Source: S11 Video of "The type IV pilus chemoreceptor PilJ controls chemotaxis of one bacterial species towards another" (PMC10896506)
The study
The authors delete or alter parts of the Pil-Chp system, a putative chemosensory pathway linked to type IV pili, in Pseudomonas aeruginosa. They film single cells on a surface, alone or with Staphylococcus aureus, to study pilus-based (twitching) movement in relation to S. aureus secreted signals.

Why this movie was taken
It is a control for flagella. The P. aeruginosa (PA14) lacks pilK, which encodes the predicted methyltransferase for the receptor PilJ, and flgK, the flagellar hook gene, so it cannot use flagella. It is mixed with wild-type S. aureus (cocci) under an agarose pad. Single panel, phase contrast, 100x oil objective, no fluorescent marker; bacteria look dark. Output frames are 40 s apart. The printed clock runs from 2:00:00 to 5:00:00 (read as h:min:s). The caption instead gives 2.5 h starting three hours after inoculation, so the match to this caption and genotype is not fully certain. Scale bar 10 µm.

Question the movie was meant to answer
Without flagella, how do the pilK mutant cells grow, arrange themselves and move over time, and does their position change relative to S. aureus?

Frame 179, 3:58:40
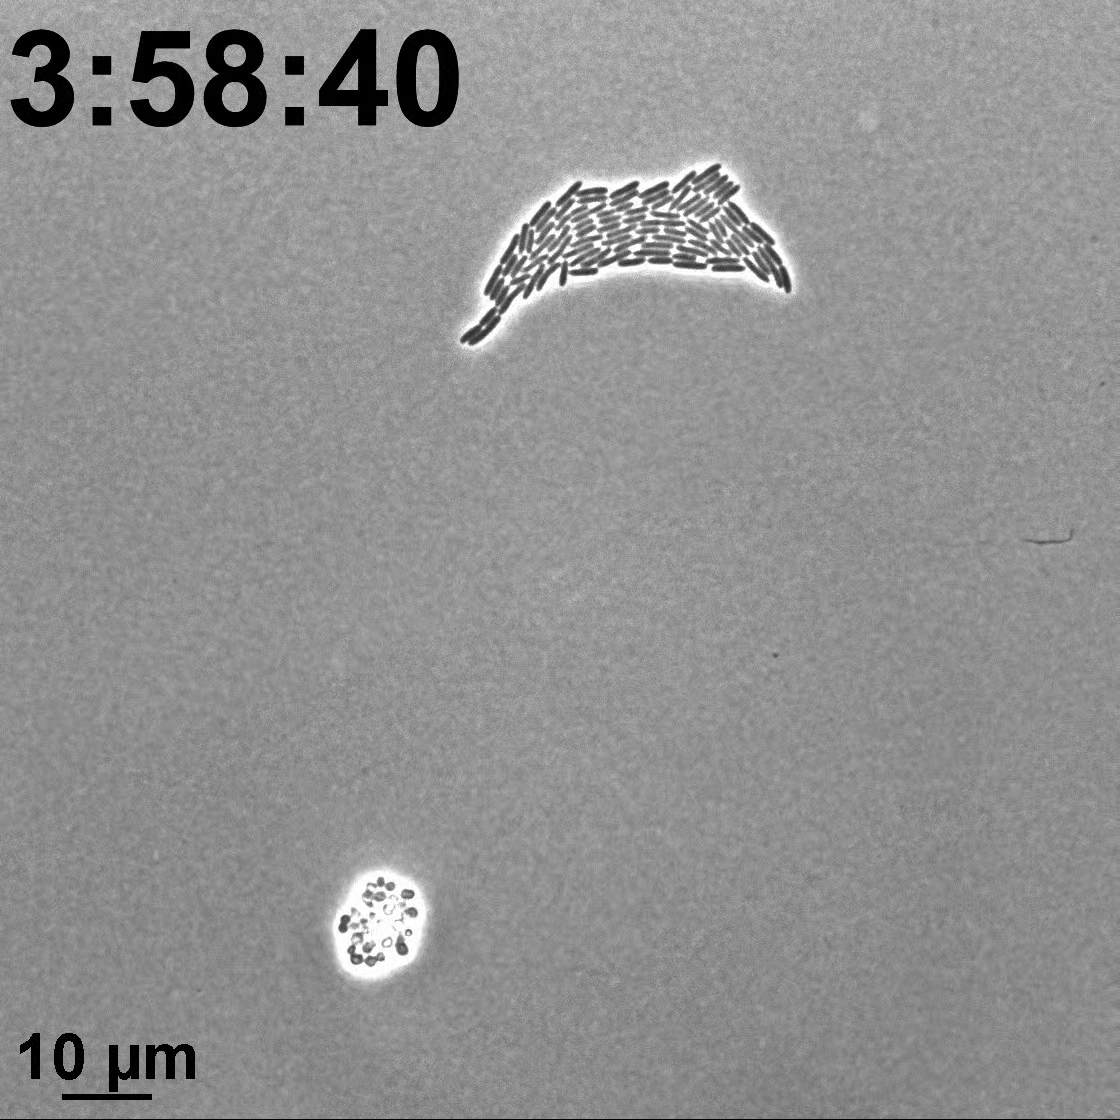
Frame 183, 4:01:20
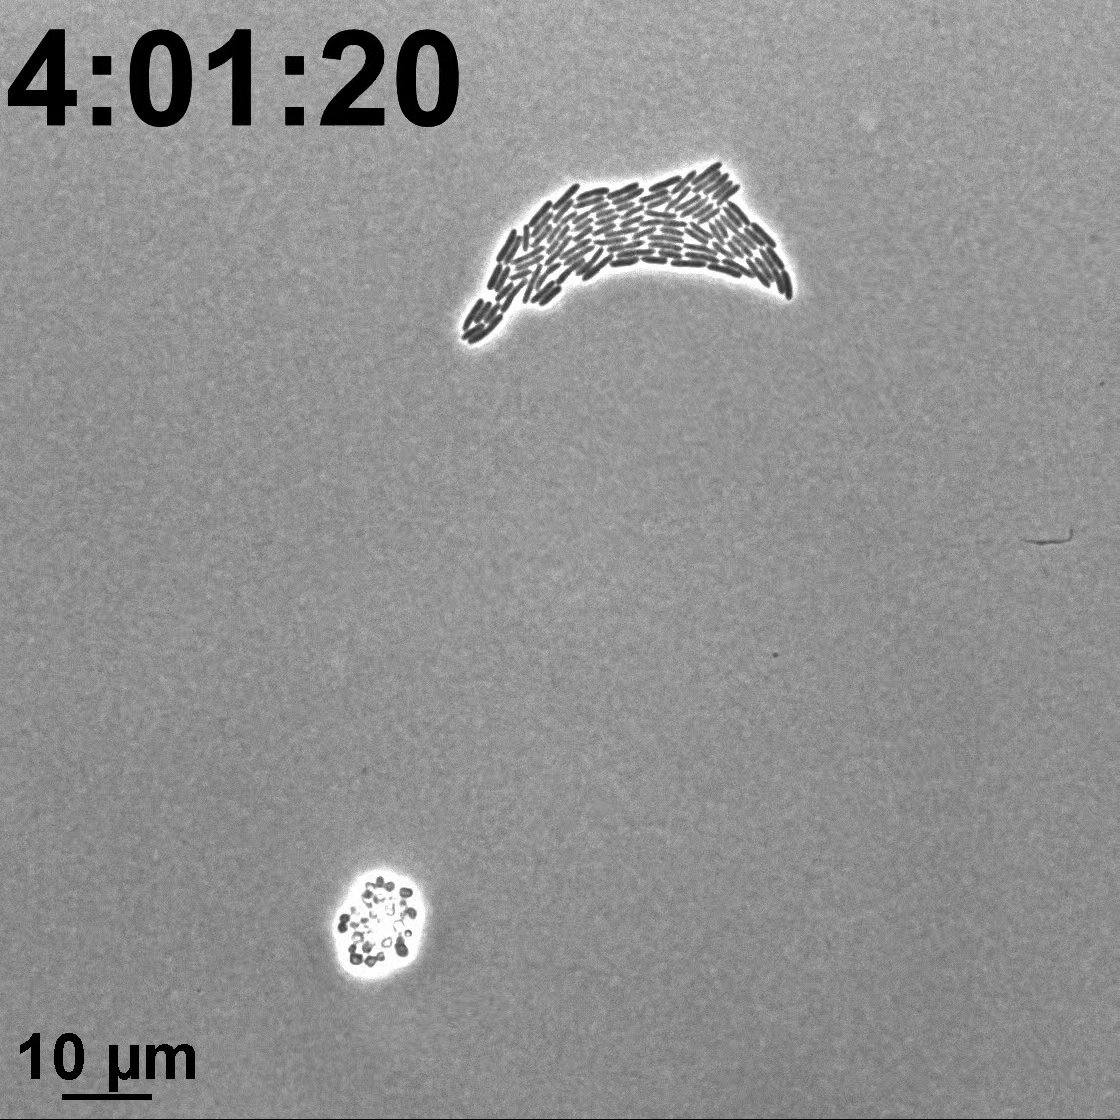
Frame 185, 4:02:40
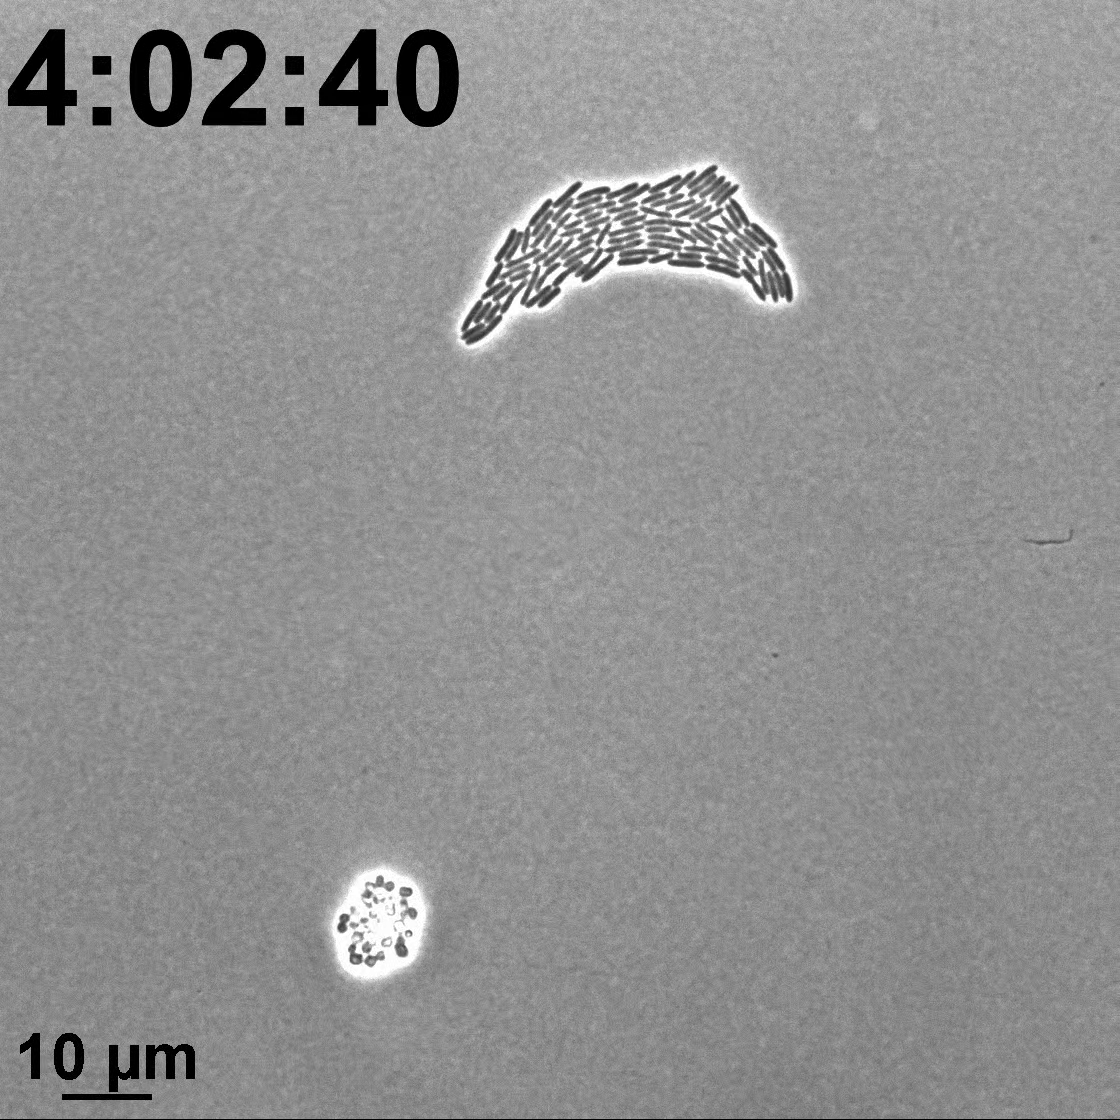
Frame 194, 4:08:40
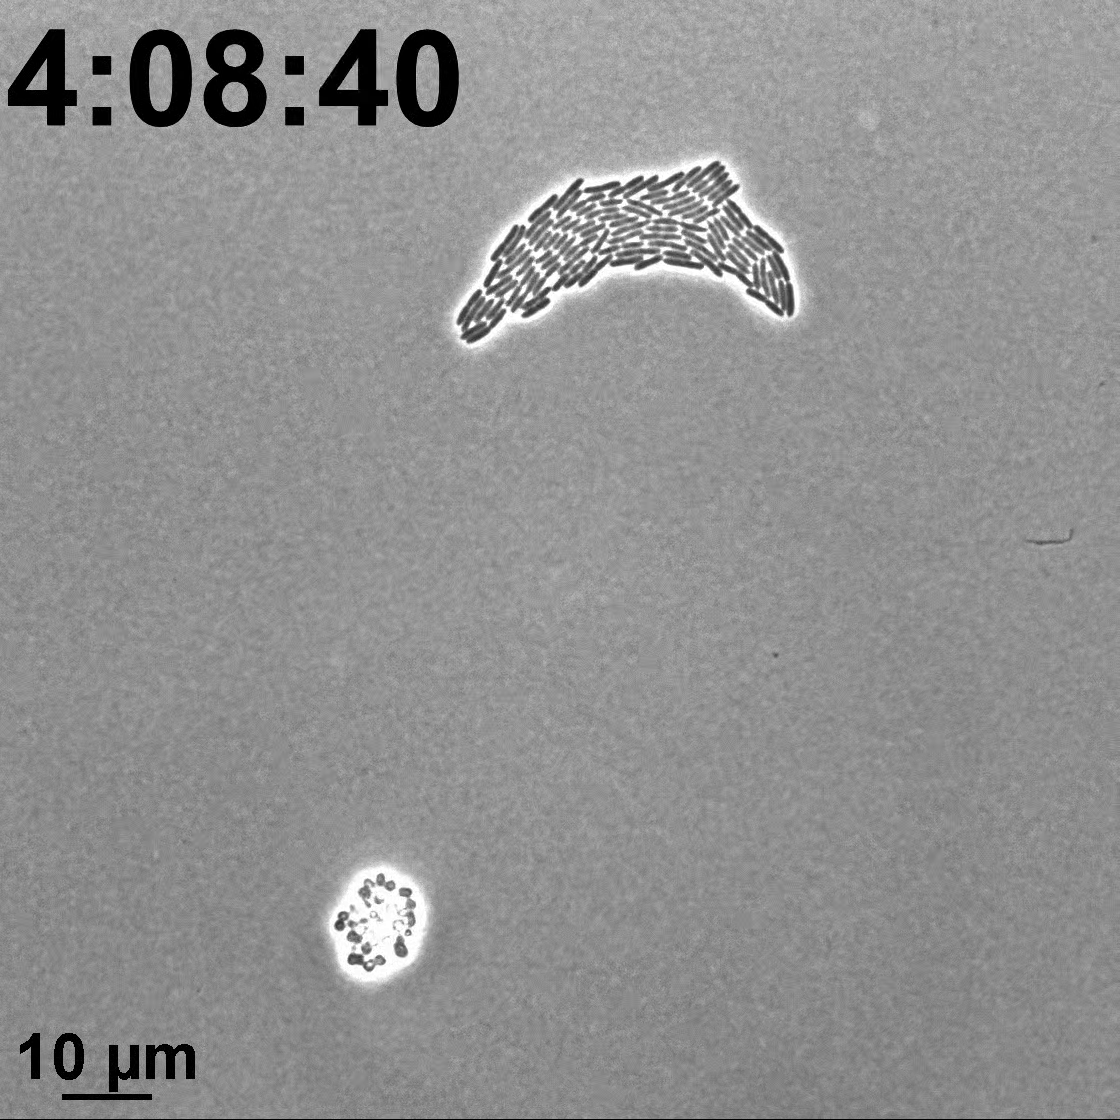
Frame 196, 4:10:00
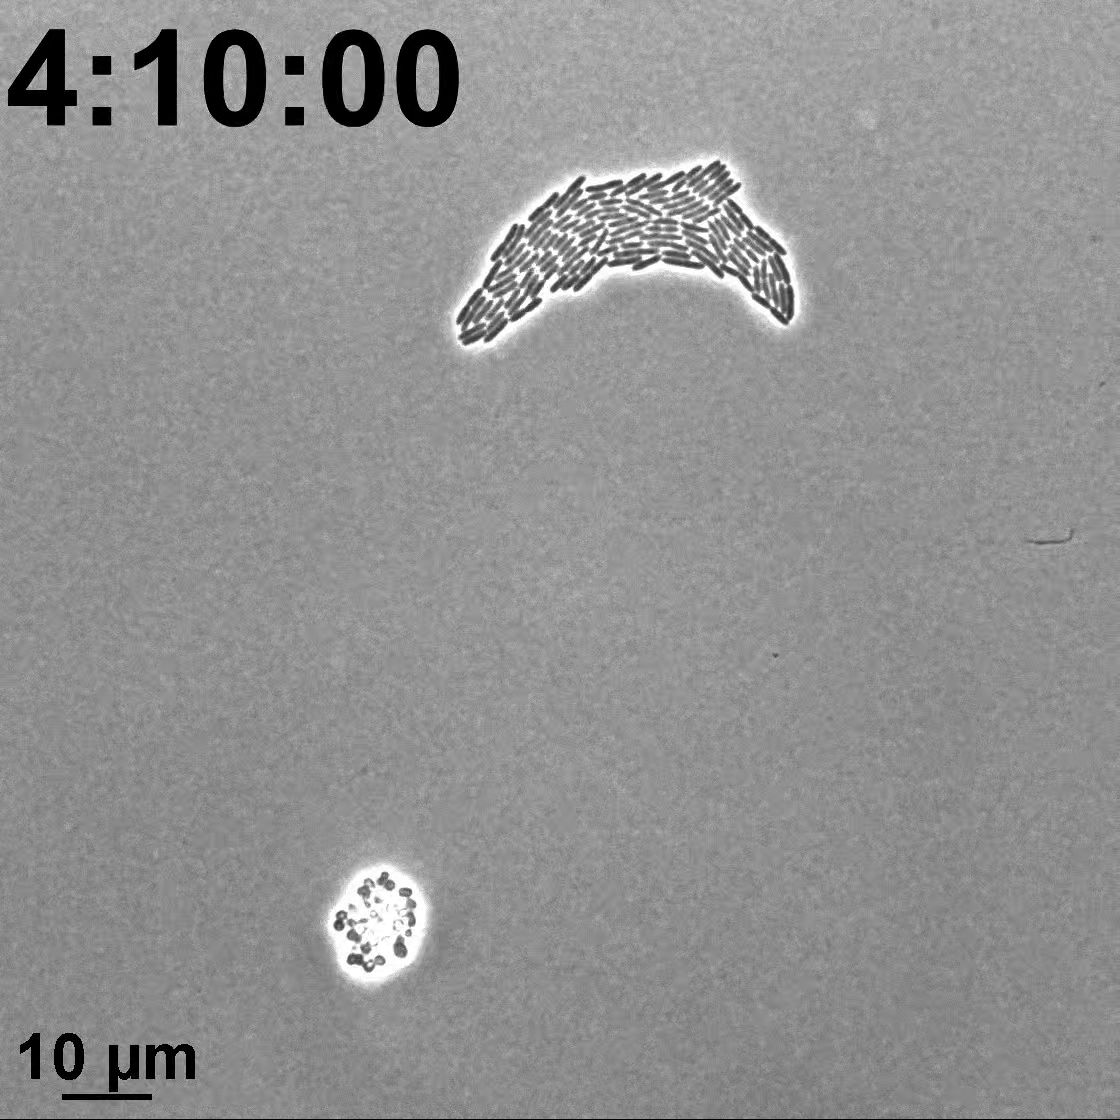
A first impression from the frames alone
Fast-sliding rods twice stop level with the leading rods and leave gaps behind them. Seen: at about 3:59:20-4:00:40 an outer-flank pair slides about 3 µm and stops beside the leading pair. At 4:24:00-4:25:20 another rod slides nearly 3 µm and also stops level with the tip. Both leave a gap or indentation behind, and the leading rods barely advance. Inference: pushing from behind should keep rods in contact and has no obvious reason to end in register with the leaders. Short pilus pulls on neighbours, lateral adhesion that is strongest when rods are in register, or the pad and liquid edge closing around the raft could each set the stopping point. This is the movie's best candidate for pilus-powered movement inside a colony that never disperses.

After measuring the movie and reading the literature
Edge rods slip suddenly, but not to register
In one movie of a growing bacterial colony, rods at the edge twice slid about 3 to 4 micrometres past nearly still neighbours, but they stopped only roughly level and neighbours soon overtook the tip; what drove the slides was not tested.

No pilin or retraction-motor mutant was available and frames are 40 s apart, so what drives these slides is untested. The automatic test of where slips stop failed its positive control.

The slides themselves are real: 2 of 2 reported events, in one movie. At about 4:00 on the clock an outer-flank pair beside the arm tip nearer S. aureus moves 2.8 and then 1.5 µm in successive 40 s steps, opening a gap of about 1.6 µm, while the leading rods stay put or recoil slightly. At 4:24 another outer rod moves 1.9, 1.1 and 0.4 µm while its neighbour hardly moves. The second slide spans a bright flash, but its displacement persists in normal frames.

The stopping rule does not hold. Neither rod stopped level within reading error; they were about 1.0 and 0.6 µm short. A few frames after the second slide, two rods at the same tip ended about 2.4 µm ahead of the former leaders. Of seven real edge jumps in a spaced sample, at least two ended out of register and one roughly level.

The first slide was not private to that tip. In the same 40 s, rods on the opposite flank jumped, and colony-wide change was 1.5 times its local median. That fits stress release in a growing raft; it does not prove it.

Pili remain possible. S5 (pilK) has 17 large edge jumps against 1 in the nonmotile S9 (pilJ flgK), or 20 against 8 with a looser threshold. But S7, also pilK, has 0 or 1, below S9. With one movie each, genotype cannot be separated from colony shape and contrast. Main-movie rates were spoiled by clock digits and are not used.

The passages read class these colonies as growing microcolonies without motility and do not discuss slips; the step-size plots opened pool pilK steps (Fig 2; S3 Fig). The nearest paper opened, PMC5856753, reports adhesion tension in E. coli and PA14 and force drops when a pole suddenly displaces. PMC2818839 reports flagella-independent side-by-side sliding in E. coli.

Verdict: real slips, overstated register, driver unknown. Ordinary intermittent rearrangement of a growing, adhering monolayer is best supported (about 65%). The original 1-2 s frames, with pilin and motor mutants, would decide.

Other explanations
1. Short type IV pilus retractions as main driver (about 15%); a mixture of pili and growth that cannot be separated (a further 15%). For: S5 (pilK) has 17 jumps >=1.5 µm² in 12,343 µm-frames against 1 in 18,133 in nonmotile S9; 20 against 8 with a looser threshold; >=2.5 µm², 5 against 0, or 6 against 1. S12, labelled as the same pilK flgK genotype, disperses. Against: S7, also pilK, has 0 (1 looser) in 16,664 µm-frames, below S9. One movie each, with different colony shape, size and contrast; PilJ loss is not a pilin deletion.

2. Lateral adhesion strongest in register, setting the stop (about 3%). Against: 0 of 2 stop within reading error, and two neighbours end about 2.4 µm ahead a few frames later.

3. Pad or liquid-edge closure as main cause (about 2%; a likely contributor to any of the above). Not separable here.

4. Imaging artefact (under 1%): drift is at most about 0.2 px per frame in the debris track, far below 13-30 px slides, and displacements persist after the flash frame.

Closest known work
PMC5856753 (opened by keyword), nearest: asymmetric polar adhesion in E. coli and P. aeruginosa PA14 creates tension and rearranges daughter cells; local adhesive force drops when a pole suddenly displaces. Same: sudden displacement in a confined growing monolayer. Differs: no stopping position relative to leaders, and pili not tested in the passages read. What is left as new: only that such slips can leave gaps at the edge of a pilK flgK raft, in one movie.

PMC2818839 (opened by keyword): E. coli daughters on agar slide side by side into four-cell arrays, also without flagella; attributed to cell-substrate interaction. Differs: first divisions, not the edge of a large raft.

PMC6180060 (abstract only): growing microcolony as an active nematic.

PMC4263163 (abstract only): pilus slingshot motion of P. aeruginosa.

PMC11868832 (abstract only): pilus dynamics, cell collisions and colony edge in pilU mutants.

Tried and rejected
1. Automated rod segmentation and linking. About 850 'slips' in the main movie gave the same median offset to the nearest neighbouring pole before, after and in background rods (0.57, 0.53, 0.58 µm), i.e. no sign of register. Not counted, because it failed its positive control: it mislinked event 1, and the flash frame excluded part of event 2.

2. Colony-mask gain/loss blobs: unstable fill, blobs of tens to hundreds of µm². At face value it gave similar rates in main and S9 (6.5 and 6.7 per 1000 µm-frames), against a genotype difference. Not used.

3. Edge-jump detector: found event 1 at 180 and the 222 slip; cannot see 217-218 because of the flash. MAIN-movie totals and rates are invalid: 17 of 24 sampled jumps were clock digits inside the crop. The S5, S7 and S9 crops exclude the clock. No corrected main rate was computed.

4. S12 was seen as an overview sheet only.

